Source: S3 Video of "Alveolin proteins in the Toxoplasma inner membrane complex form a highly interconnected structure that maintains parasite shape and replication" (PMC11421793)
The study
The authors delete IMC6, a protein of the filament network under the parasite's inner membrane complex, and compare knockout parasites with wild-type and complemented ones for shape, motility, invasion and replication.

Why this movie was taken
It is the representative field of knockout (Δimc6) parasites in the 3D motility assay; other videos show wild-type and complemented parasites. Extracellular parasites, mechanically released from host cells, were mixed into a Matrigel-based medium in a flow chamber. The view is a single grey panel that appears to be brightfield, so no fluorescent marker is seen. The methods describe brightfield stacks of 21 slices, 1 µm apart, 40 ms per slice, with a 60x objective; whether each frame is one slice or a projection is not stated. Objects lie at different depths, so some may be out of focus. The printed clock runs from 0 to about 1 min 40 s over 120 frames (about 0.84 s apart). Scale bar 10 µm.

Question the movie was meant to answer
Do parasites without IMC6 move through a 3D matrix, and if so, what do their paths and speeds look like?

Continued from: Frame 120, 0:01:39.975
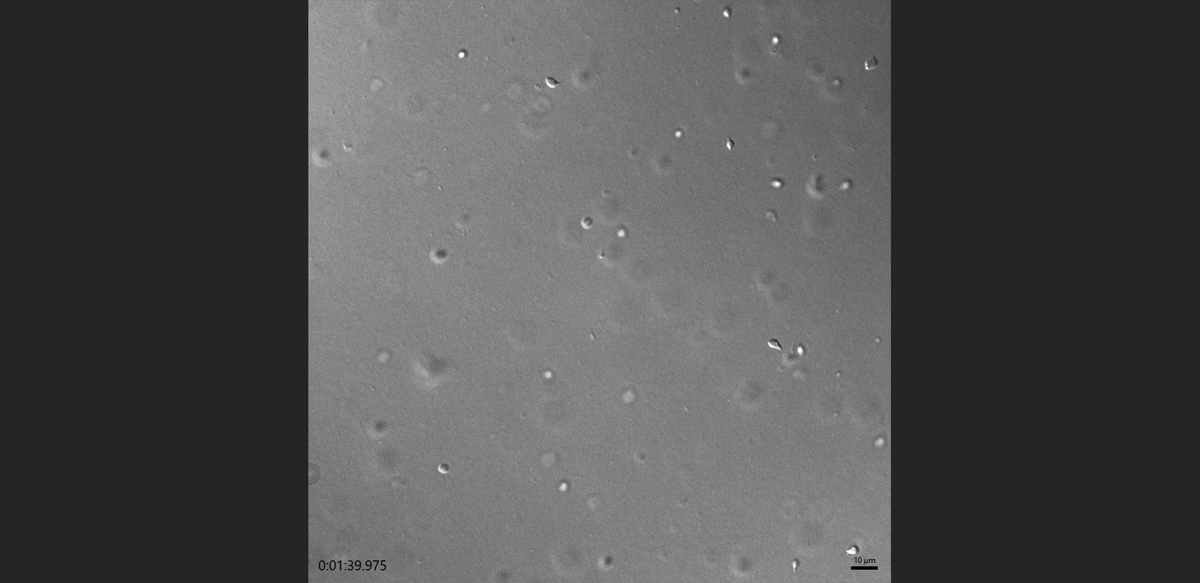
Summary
Tachyzoites glide when actin and myosin A, anchored in the inner membrane complex, pull surface adhesins rearward. Without IMC6, two defocused parasites glide within the first 3 s, while the in-focus cells rest. The central cell moves in bouts from about 7 s until about 41 s, roughly 9–10 µm net, then rests to the end. A right-hand parasite, the early leader, covers about 27 µm by 75 s, surging to slightly over 1 µm/s between slow phases, then stops as a spindle. Others start later, including a cell left of centre, which surges at about 69 s, and one near a resting pair, which is still until about 57 s and then covers about 10 µm. That cell pushes out a thin tip from 66 s and slips through a waist at about 78 s. At least 13 parasites travel more than 2 µm. Neighbours hold still while movers take different directions, so gel flow does not explain the travel.

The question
Δimc6 parasites clearly move through a 3D matrix: comparing 0:00:11.762, 0:00:36.966, 0:01:14.771 and 0:01:39.975 shows independent displacements among still cells. Projected paths are short and nearly straight or gently bent; the early leader turned by roughly 25–30° between its first and later travel. Bursts reach about 1 µm/s, with 0.2–0.7 µm/s averages during many active intervals and long pauses. In other work, wild-type cells average about 0.6 µm/s with peaks near 2 µm/s (PMC3906025). Many cells never visibly move, but only about a third to a half of wild-type cells did so in other 3D assays (PMC9839348, PMC3906025), so that alone is not a defect. Depth travel is hidden, so the speeds here are minimum estimates.

In the study's wild-type field (S1 Video), the in-focus cells are mostly slim crescents and several paths are clearly sinuous; one tracked cell covers about 28 µm with bursts near 1 µm/s. The Δimc6 cells here are squat, with no full helical turn resolved, while the best gliders reach similar burst speeds. The visible contrast is therefore in shape and perhaps path rather than ability to move, but deciding it needs 3D tracking of many cells.

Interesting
1. Two movers develop a waist. In the one near the resting pair, the waist stays nearly fixed in the gel while the front lobe grows and the rear shrinks, then the cell jumps forward. Wild-type cells move through such stationary rings of attachment (PMC9839348), so this grip probably survives without IMC6. Confidence is moderate. A labelled gel for force mapping would test it against squeezing through pores.

2. The early leader's surges centred on about 29, 34, 43, 50, 55 and 60 s, weakening over time, with a last one near 69 s. Wild-type passage through a constriction averages 6.8 s (PMC9839348), so each surge may be one grip cycle; a projected helix is the alternative. Confidence is low to moderate. Tracking in 3D with a marked apical end would separate them.

3. Cells start at different times, and several movers, including the central cell and the early leader, then stay stopped for tens of seconds. Calcium signals may limit each bout, attachment may fail, or the gel may trap the cell. I am fairly sure of the stopping but not its cause. A calcium reporter, a motility agonist and softer gels would test it.

